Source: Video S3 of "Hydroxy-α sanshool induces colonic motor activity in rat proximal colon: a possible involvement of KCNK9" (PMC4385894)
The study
The authors test how hydroxy-α sanshool (HAS), an ingredient of the Japanese medicine daikenchuto (TU-100) that acts on TRPV1/TRPA1 and on certain two-pore potassium (KCNK) channels, affects movement of isolated rat colon, using intraluminal pressure recording and video.

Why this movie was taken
It compares one colon preparation before drug and with HAS. A 2-3 cm segment of proximal colon from a male Sprague-Dawley rat lies in an organ bath of warm Krebs solution (34-35°C), tied with string at both ends to an input port (oral end) and an output port (aboral end); which side of the picture is oral is not stated. The lumen is loaded to about 4 cmH2O. Ordinary colour video, no stain or marker. Single view; the printed label reads "Pre" (before HAS) and later "HAS 10 uM" (HAS added to the bath, serosal side). No clock or scale bar; playback speed, and whether HAS was added at 30 min or 3 h, are not stated for the movie.

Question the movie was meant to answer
Does the shape and movement of the colon segment differ between the Pre and HAS periods, and if so how, where and in what direction?

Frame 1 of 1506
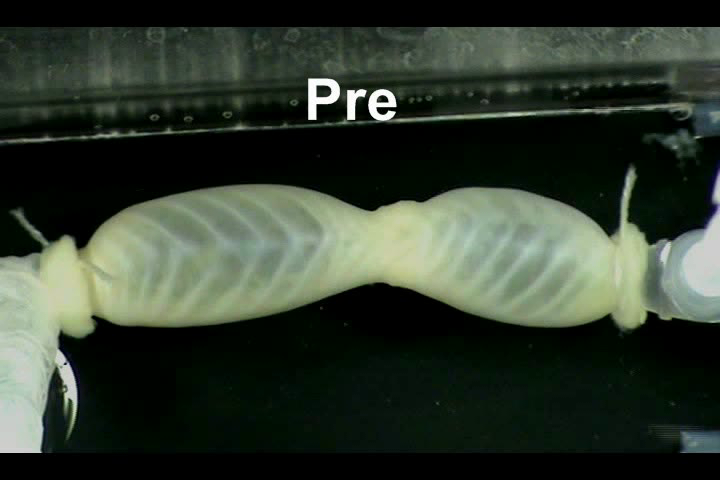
This isolated rat proximal colon is a pressurised muscular tube that still carries its own motor circuitry. Outer longitudinal muscle shortens it, and inner circular muscle narrows it. In the gut generally, interstitial cells of Cajal pace this muscle, while stretch-sensitive enteric neurons excite or inhibit it, so contractions can either mix the contents in place or travel and propel them. The mucosal folds show through the thin, distended wall as the oblique, herringbone ridges typical of rat proximal colon. The experiment asks how HAS, reaching the serosa, alters this behaviour. It could activate TRPV1/TRPA1 on nerve endings or other cells, or block KCNK potassium channels and so make neurons or muscle more excitable.

Before drug, the colon is already active, or at least holding local tone. Near mid-length the circular muscle has narrowed the tube to roughly half its width, and the wall there is opaque and slightly puckered, as expected when contracted wall thickens and gathers. On either side the muscle is relaxed enough for the fluid load to balloon the wall into two chambers, with the folds spread apart. One frame cannot say whether this ring is fixed or travelling, nor which end is oral.

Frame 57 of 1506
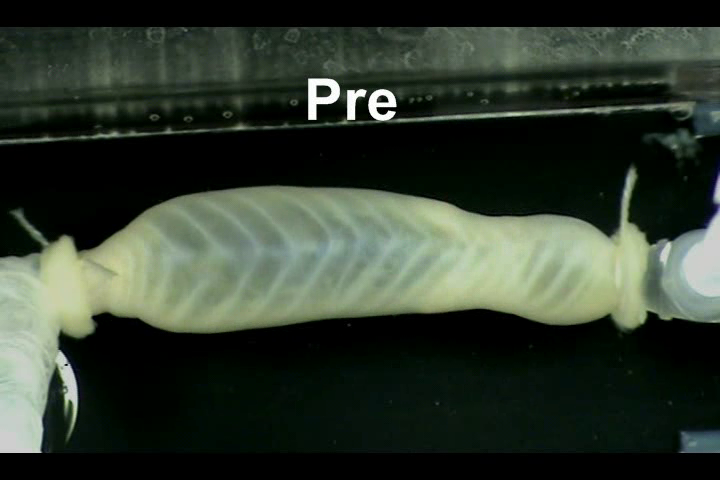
The ring was a travelling contraction. The circular muscle passes its activity along the tube, carrying the narrowing from near mid-length most of the way toward the clear-connector end. This is propagation rather than the tube sliding, because wall that was opaque relaxes and its folds spread apart again behind the ring, while folds ahead are gathered in turn. The far chamber shrinks as the one behind lengthens, yet the segment's overall volume, estimated from its outline, stays within about 2%. Fluid is therefore mostly redistributed back through the still-open ring, which mixes the contents rather than expelling them.

The ring keeps most of its depth at first, then becomes broader and shallower, so fewer muscle cells are probably contracting together as it nears the tie. Meanwhile the wall beside the opposite tie, ballooned earlier, tapers inward. Under a maintained fluid load this suggests a new circular contraction starting there. Repeated waves from that end would fit either Cajal-cell pacing or stretch-triggered enteric reflexes, but whether this direction is aboral remains unknown.

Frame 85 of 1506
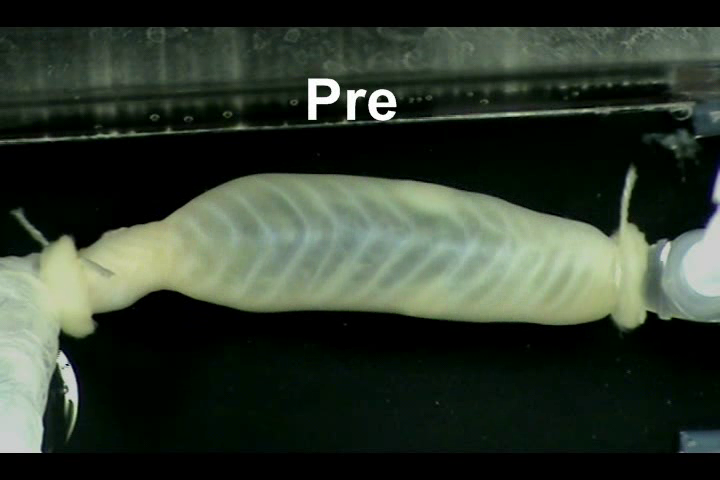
The previous wave has died out beside the clear-connector tie, and the suspected second contraction is now established at the opposite end. The old waist flattens first, and its wall fills out into a smooth taper with its folds spreading apart, so the circular muscle there relaxes near the tie. Little changes at the other end at first. Then the muscle narrows into a pale, opaque neck, roughly half the width of the chamber ahead, and its leading edge advances toward mid-length.

Wall behind that edge is still narrow and only begins to widen slightly, so this is a lengthening contracted zone rather than the discrete ring seen earlier. Fluid pushed out of it probably helps open the former waist, alongside relaxation there.

Two successive waves spreading the same way suggest repetitive activity with a preferred direction before drug. Cajal-cell pacing and a stretch reflex both remain possible. The neck and adjoining chamber also bend, perhaps because longitudinal muscle shortens unevenly.

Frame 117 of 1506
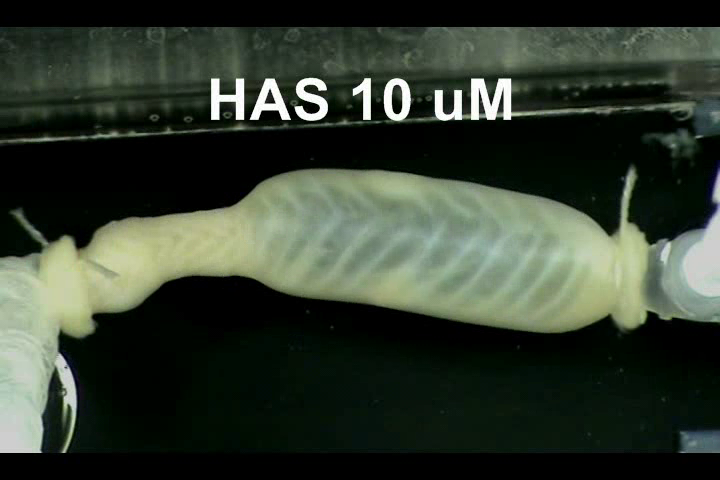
The contraction that began before drug keeps advancing while HAS is added, so this wave cannot yet be credited to HAS. The circular muscle recruits successive stretches of wall from the cannula tie toward mid-length, turning the short neck into a long, opaque one less than half as wide as the chamber ahead, with its folds crowded together. The direction matches both earlier waves.

A pipette enters the bath beside that tie partway through, presumably delivering HAS to the serosa, and the label then changes. The neck was already lengthening before it arrived.

Late on, the wall nearest the tie rounds out slightly though still pale, suggesting partial relaxation behind the front. Ahead, the chamber becomes shorter and fuller, and its formerly tapered far end swells. The front is probably pushing fluid into compliant or relaxing wall; stretch alone or descending inhibition could explain this. HAS must still diffuse through the serosa to nerves and muscle, so later waves are the better test.

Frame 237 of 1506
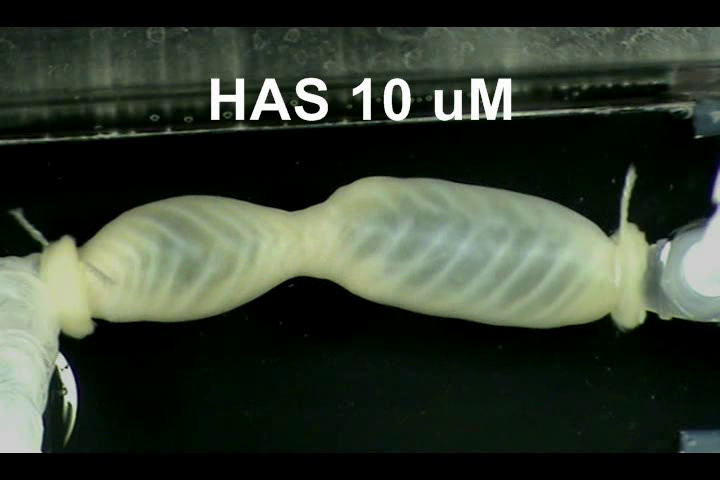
The circular muscle keeps this contraction moving in the same direction while releasing it from behind, so the long neck becomes a discrete ring near mid-length. The front advances slowly, in places marked by a fine circumferential crease, as a sharply bounded band of contracting muscle would produce. Behind it, relaxation spreads from the tie: folds reappear and separate, and the wall fills into a second chamber, most quickly at the end. The ring stays about as narrow as the neck was, so only the contracted length shrinks, not its local strength. The narrowed wall also tightens and eases in small pulses every 15 to 18 frames, a faster rhythm riding on the slow wave.

The chamber ahead shortens without ballooning further, while the segment's estimated total volume barely changes. Most of its fluid must therefore return through the open ring into the refilling chamber.

The shape now resembles the first pre-drug frame, so no new pattern is evident. The front does cover less wall per frame than it did in the neck's first advance, which could be an early HAS effect or the normal course of a wave.

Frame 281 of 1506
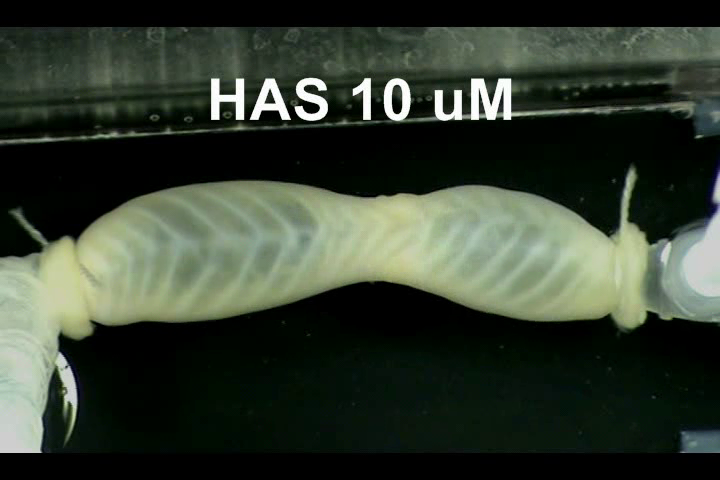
The circular muscle carries the same wave past mid-length toward the clear-connector tie, but its grip weakens as it goes. The narrowing keeps its place at the boundary between relaxing wall behind and newly recruited wall ahead. At first the front is steep and creased; then the ring broadens and opens from a little under half to about 60% of the neighbouring chambers' width. Small puckers spread across one side of it, probably where several adjacent bands of circular muscle contract unevenly, perhaps with local longitudinal shortening.

Behind the ring, muscle relaxes and folds spread apart as that chamber lengthens and widens. The chamber ahead shortens and also narrows slightly. The segment's estimated total volume holds steady, so fluid is mainly flowing back through the open ring, which mixes more than it propels.

The first pre-drug wave also faded this way, so HAS need not be the cause. No new contraction is visible yet at the starting tie, where the wall remains full.

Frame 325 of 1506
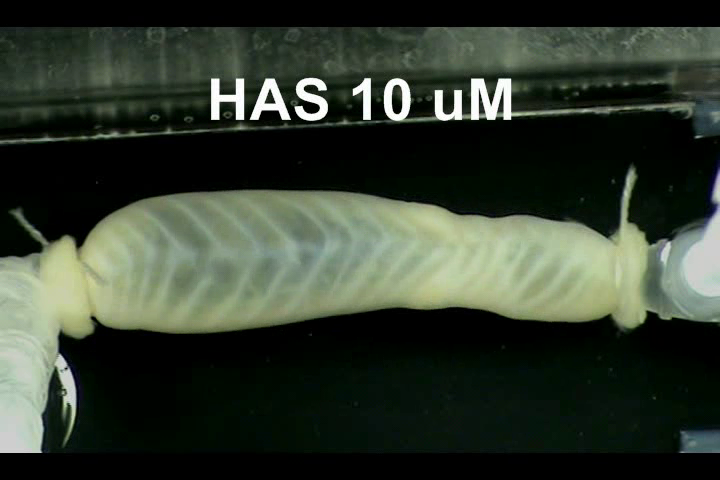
The circular muscle carries this wave nearly to the clear-connector tie, where a discrete ring gives way to weaker, more diffuse contraction. Several small puckers give way to one steep, notched edge that moves ahead mainly on one flank, so adjoining muscle probably contracts unevenly around the circumference. The notch then flattens into a shallow step. The ring opens to roughly two-thirds of the large chamber's width, while the short chamber ahead narrows by about a fifth and its translucent gaps between folds shrink.

Because the lumen appears open between them, both chambers probably share nearly the same pressure. The narrower end is therefore likely held by active circular tone, rather than simply emptied. Behind it, muscle relaxes and the larger chamber lengthens, while the segment's estimated volume rises by a few percent, so backflow and slight refilling dominate over expulsion.

The ring crosses this stretch in about 40 to 45 frames, as the pre-drug wave did, so its speed here is unchanged. The fading near the tie also repeats. The starting tie still shows no new contraction, so a distinct HAS effect is not yet evident.

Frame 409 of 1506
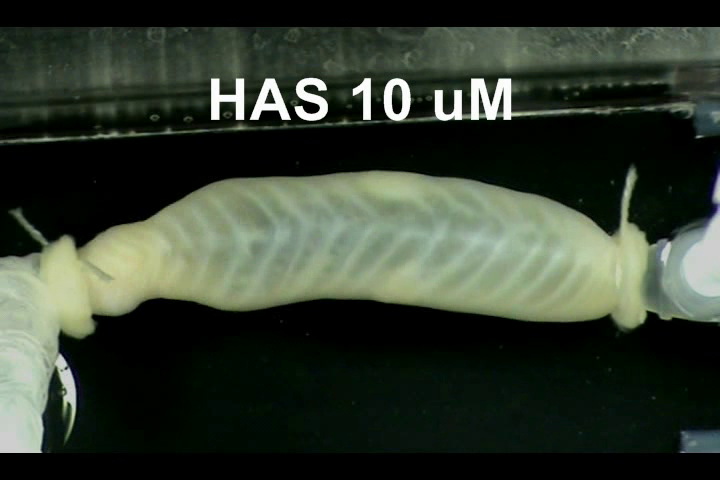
The colon now starts a new circular contraction at the cannula tie, the first wave in view to begin wholly after HAS was added. The old wave first dies out: its step smooths away, leaving one tapered chamber. Muscle beside the starting tie then contracts in small pulses about 15 to 20 frames apart, partly easing between them, turning opaque and creased. The neck lengthens to a little over half the chamber's width. Such pulses suggest rhythmic pacing of the muscle beneath the slower contraction.

Folds and a pale flank patch beyond the neck drift toward the starting tie while the front advances the other way. Between fixed ties, this suggests longitudinal muscle shortens the contracting end while relaxed wall stretches elsewhere. The body arches too, as in the earlier wave. At the clear-connector end the wall widens and its folds separate, so muscle there probably relaxes and accepts displaced fluid; the segment's estimated total volume has not fallen.

The starting site and direction therefore survive so far. Cajal-cell pacing or a stretch reflex could still explain the start; whether HAS changes the wave's strength or speed remains unclear.

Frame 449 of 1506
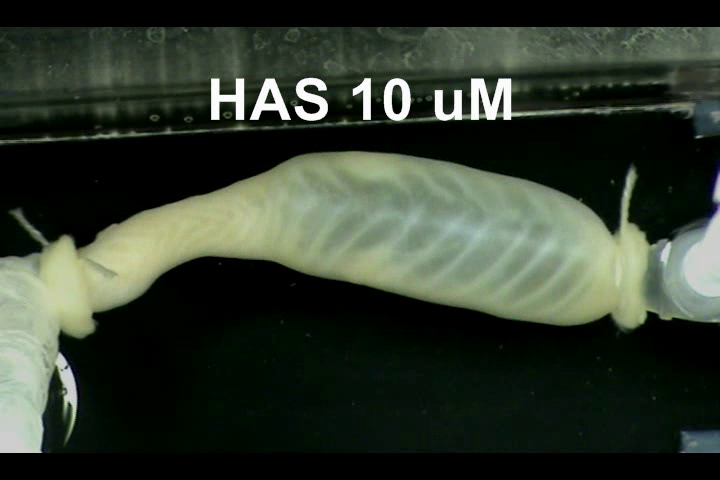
The circular muscle turns the short contraction at the cannula tie into a long neck, so the first wave begun under HAS spreads in the same direction as those before. Its advance is rhythmic: the neck tightens, eases and tightens again about every 20 frames, and the front moves on with each pulse, recruiting a much longer stretch of wall in the last one. Small rhythmic contractions are therefore adding to a slower, sustained one. Cajal-cell slow waves could set such a rhythm, but nothing here reports them.

In the neck, now a little under half the chamber's width, the folds crowd into fine chevrons and the wall is opaque right back to the tie, so relaxation behind the front has not begun. The chamber ahead shortens, while its far end swells and its translucent gaps darken and widen, as compliant or relaxing wall accepts displaced fluid. Late on, the segment's estimated volume falls by nearly a tenth, so some fluid now leaves. The late arching, with the flank patch shifting back toward the neck, supports longitudinal shortening there.

A comparable neck formed before HAS could have acted, so the shape alone so far shows no clear drug effect.

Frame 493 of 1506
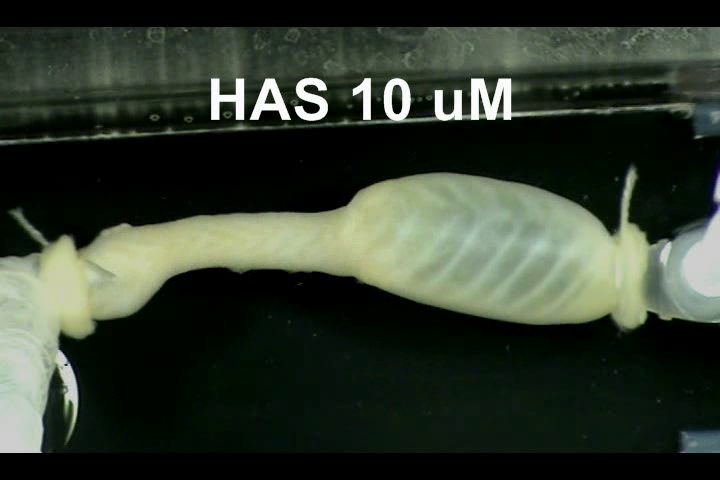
The circular muscle now holds nearly half the colon in one continuous contraction, because it recruits new wall at the front faster than it releases wall behind. The front advances quickly at first, then slows near mid-length, where its shoulder steepens and finally softens a little. The neck tightens to about 40% of the chamber's width and becomes almost uniformly opaque, so contraction deepens as well as spreads. The body's arch flattens as this neck straightens, probably as stiffened muscle pulls against the fixed ties.

The main consequence is expulsion. The chamber ahead shortens without widening, and the segment's estimated volume drops by about a quarter in this interval. Fluid probably leaves by the port at that end, because the opposite end is shut off by the neck and its short stub is only slightly rounder. The wave under way at HAS addition never lowered the volume by more than about 8%.

That wave was also already a discrete ring with a refilled chamber behind when it reached mid-length. Delayed relaxation, with stronger emptying, could be an early HAS effect, for example through greater neuronal or muscle excitability, but one wave cannot exclude normal variation.

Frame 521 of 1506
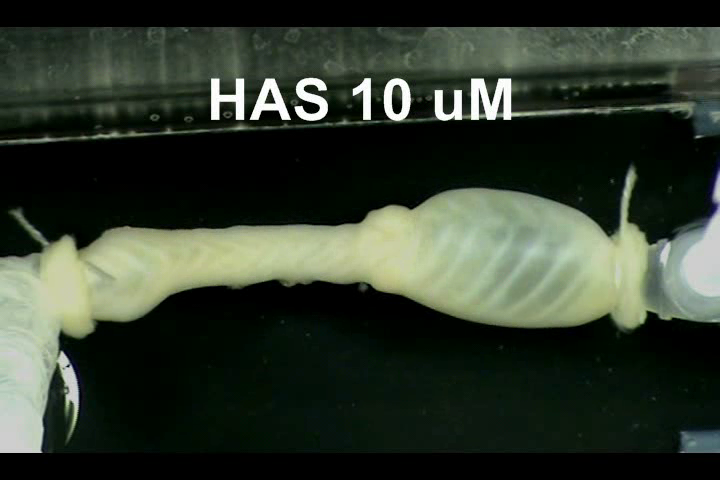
The circular muscle keeps the long neck contracted while recruitment ahead becomes stepwise. The neck's front steepens, moves a little, then stalls. A new band contracts just beyond it, mainly on one flank, and traps a short, opaque collar between neck and chamber. The collar is about one and a half times the neck's width, so its muscle is probably only partly contracted. A tissue tag on the opposite flank barely moves along the tube, which means new wall is being recruited rather than the whole tube sliding. Neighbouring bands firing slightly out of step, or unequal strength around the circumference, could produce this. The previous wave showed similar notches, so they are not specific to HAS.

The chamber shortens but stays about as wide, still distended by the fluid trapped in it. The segment's estimated volume falls by a further eighth, in small steps, while the starting stub hardly refills, so fluid continues to leave, probably by the port. Folds become slightly clearer in the stub and neck, perhaps an early loss of tone. The neck keeps its width, however, so the delayed relaxation persists, still in a single wave.

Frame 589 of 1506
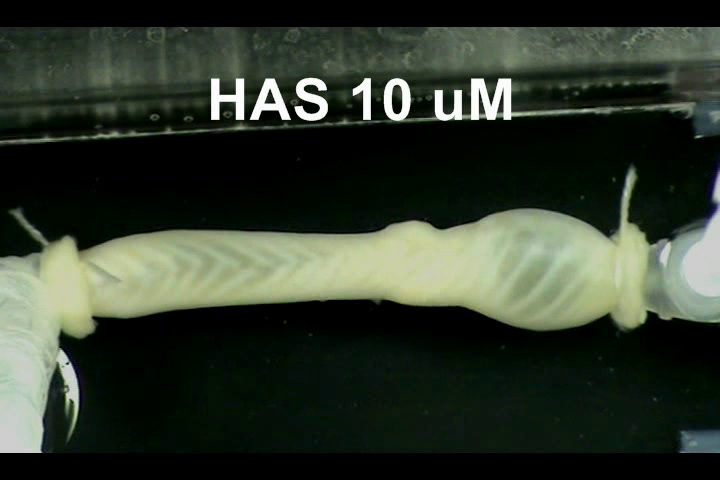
The circular muscle now releases the long neck from behind, so the delayed relaxation was a delay, not a permanent contraction. Relaxation spreads from the cannula tie: open chevron folds reappear first beside it and then progressively further along, as the wall there widens from a narrow neck into a slender tube about 70% of the remaining chamber's width. It does not balloon as it did behind the previous wave, so its muscle probably keeps some tone.

Ahead, the front crosses the collar and recruits another opaque band. It steepens briefly into a creased step, then smooths, again suggesting stepwise recruitment. The collar's pucker shifts only slightly, together with the tissue tag, so it is a persistently gathered patch of wall while contraction passes beyond it.

The chamber shortens by about a third and narrows slightly. Some fluid may flow back into the reopening tube, but the segment's estimated volume falls by another sixth, so net outflow continues. Since it began, this wave has expelled about half of the segment's volume, whereas the wave under way at HAS addition lost less than a tenth. This broad, strongly emptying contraction could reflect HAS-enhanced excitability, but it is still one wave.

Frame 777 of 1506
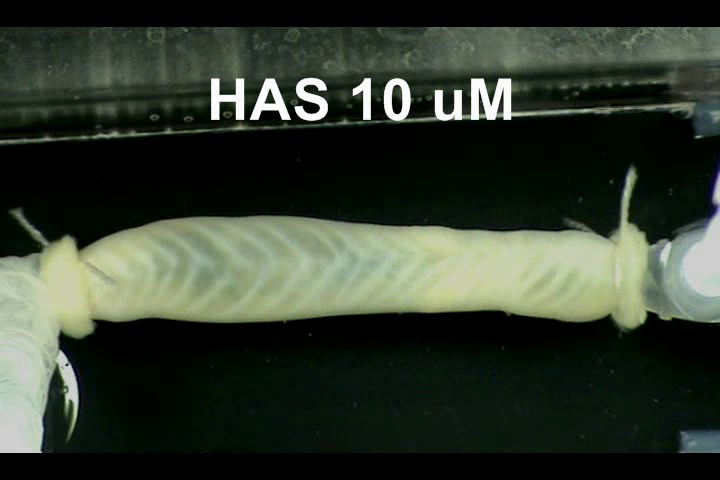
The circular muscle finishes this wave quickly, then the colon turns to small, regular ripples. First, contraction sweeps the last chamber down to about three-quarters of its former width while wall beside the cannula tie widens, with broad, dark gaps between its folds. The segment's estimated volume hardly changes meanwhile, so the fluid runs back through the open lumen. The pucker and a tissue tag shift toward the clear-connector tie, consistent with longitudinal shortening there as the wall behind stretches.

The pale wall toward the clear connector then narrows and reopens about every 32 frames, its width changing by roughly a tenth, so it is paced rather than simply toned. In the rat colon, similar ripples persist during nerve block and match the slow waves of submuscular Cajal cells (PMC3618275). Here that identity is probable, not shown. The segment meanwhile refills slowly, and relaxation creeps forward.

No new large contraction appears at the starting tie, although the gap since the last start already exceeds the preceding one, if playback is constant. HAS might lengthen the interval through inhibitory nerves or weaker excitatory drive, or the emptied wall may be too little stretched to trigger a wave; normal variation also remains possible.

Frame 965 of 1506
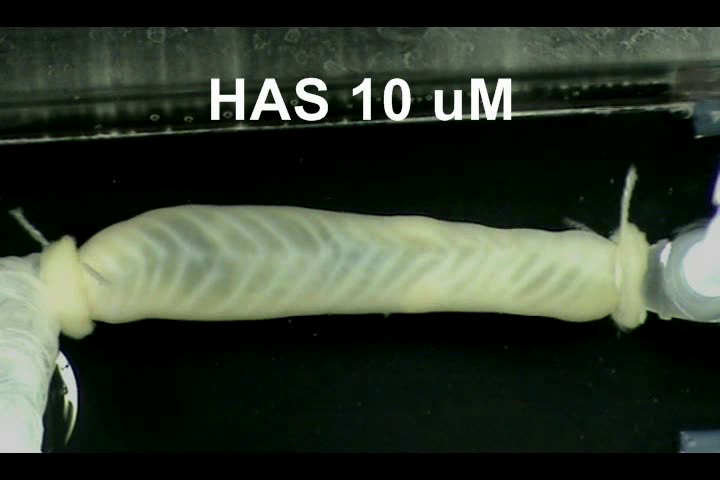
The colon keeps rippling without launching a large contraction from the cannula tie. Circular muscle about four-fifths of the way to the clear connector narrows and reopens six times here, once about every 32 frames. Each shallow ring starts there and spreads a short way in both directions. A much fainter rhythm of the same period runs in the broad chamber beside the cannula tie. Ripples that spread either way match the slow-wave-paced ripples known from rat proximal colon, which do little to propel (PMC3618275). If that is what they are, their steady period means the fast pacing has not slowed, and what is missing is the drive that builds a large wave.

Meanwhile the chamber beside the cannula tie widens by nearly a tenth, relaxation reaches past mid-length, and the estimated volume rises by about a sixth as the load refills the segment. The pale wall toward the clear connector becomes more translucent, with its folds spreading.

The gap since the last wave began is now roughly twice the preceding one, if playback is constant. The starting wall is still only about four-fifths as wide as when earlier waves began, so too little stretch could explain the delay. HAS could also reduce excitatory reflex drive or increase inhibitory-nerve output, and slow recovery remains possible.

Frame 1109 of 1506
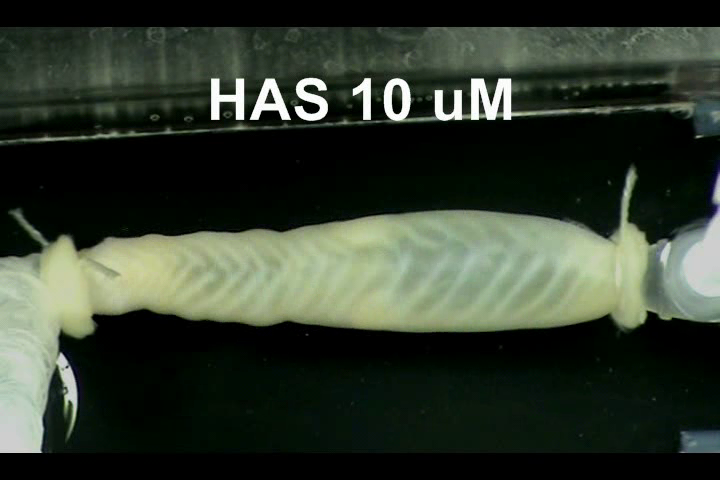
The colon ends its long pause with a new circular contraction at the cannula tie, so under HAS the initiating site is delayed, not silenced. The ripples toward the clear connector first continue and then weaken. Muscle beside the mid-length pucker next squeezes a shallow waist about every 20 frames, faster than the ripples, while folds beside the cannula tie swing back and forth. The waist relaxes without travelling. Then the wall beside the tie contracts in quick steps along roughly 40% of the colon, turning most opaque next to the tie.

Small scallops line both flanks of this narrowed segment, which is still about two-thirds of the chamber's width. Several neighbouring bands of circular muscle are probably contracting unevenly or nearly together, unlike the smooth, deeper neck of the previous wave. The pucker shifts toward the starting tie, consistent with longitudinal shortening there. Wall near the clear connector widens by about a third and its folds spread, as relaxing or compliant muscle accepts displaced fluid.

The gap between wave starts is a little over twice the preceding one, if playback is constant. The wave begins with the segment about three-quarters as full as at the previous start, so refilling may help set the timing; stronger inhibition or weaker drive under HAS remains possible.

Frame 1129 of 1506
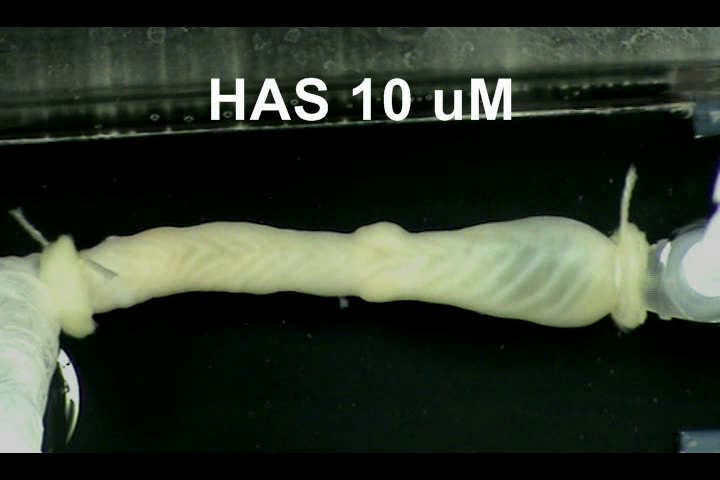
The circular muscle turns this delayed start into a fast, sweeping contraction that empties the colon. The front passes mid-length and the familiar pucker, leaving only the last part of the colon near the clear connector distended. If playback is constant, the wave needs about 35 frames from its start to reach the pucker, against about 150 for the first wave under HAS, so slower initiation does not mean slower spread. The tissue tag barely moves as the front passes it, so new wall is being recruited rather than the tube sliding.

The early scallops merge into a smooth, opaque neck about half the chamber's former width, as neighbouring bands contract more uniformly. A raised collar forms again at the same patch, suggesting a persistent local weakness or gathering.

The chamber first swells slightly, then shortens and narrows while the neck stays mostly closed down. The segment's estimated volume falls by about 40% within this interval, so a large share of the contents is expelled, probably through the port at that end. Fold chevrons become faintly clearer in the neck, perhaps as tone eases. Such rapid coordination suggests excitatory enteric drive, perhaps after fuller recovery or enhanced by HAS.

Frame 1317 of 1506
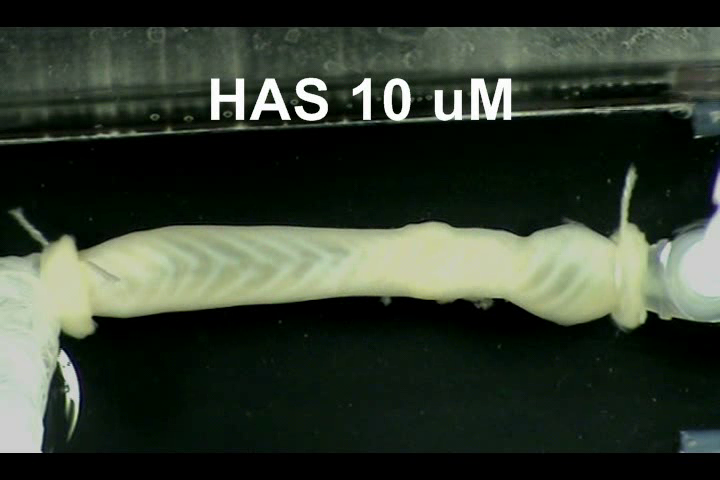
The circular muscle releases this contraction from behind while its front slows sharply, so the fast sweep applied only to the first part of the colon. The neck first tightens and arches, its mid-portion briefly loosening before paling again. Then muscle beside the cannula tie relaxes: the stub rounds out, and open chevron folds spread progressively to mid-length. The front crosses the gathered collar, leaving a tight ring just beyond it, so at most about 70% of the colon is narrowed at once, then creeps on and nearly stalls at a creased shoulder close to the clear-connector tie.

What remains is a band covering about a third of the colon, roughly 80% as wide as the wall behind and two-thirds as wide as the chamber ahead. The far chamber shortens greatly while the wall behind refills. The estimated volume first falls a little further, to half its value at this wave's start, then recovers, so early outflow gives way to backflow and refilling. The tag and collar shift toward the clear connector, consistent with longitudinal shortening there.

Wall beside the tie relaxes sooner than in the first HAS wave. Wall a third of the way along, however, stays narrow for about 150 frames, as it did then, against about 50 in the wave under way at HAS addition. Prolonged holding therefore recurs, alongside the longer interval, though lower filling may help keep the tube narrow.

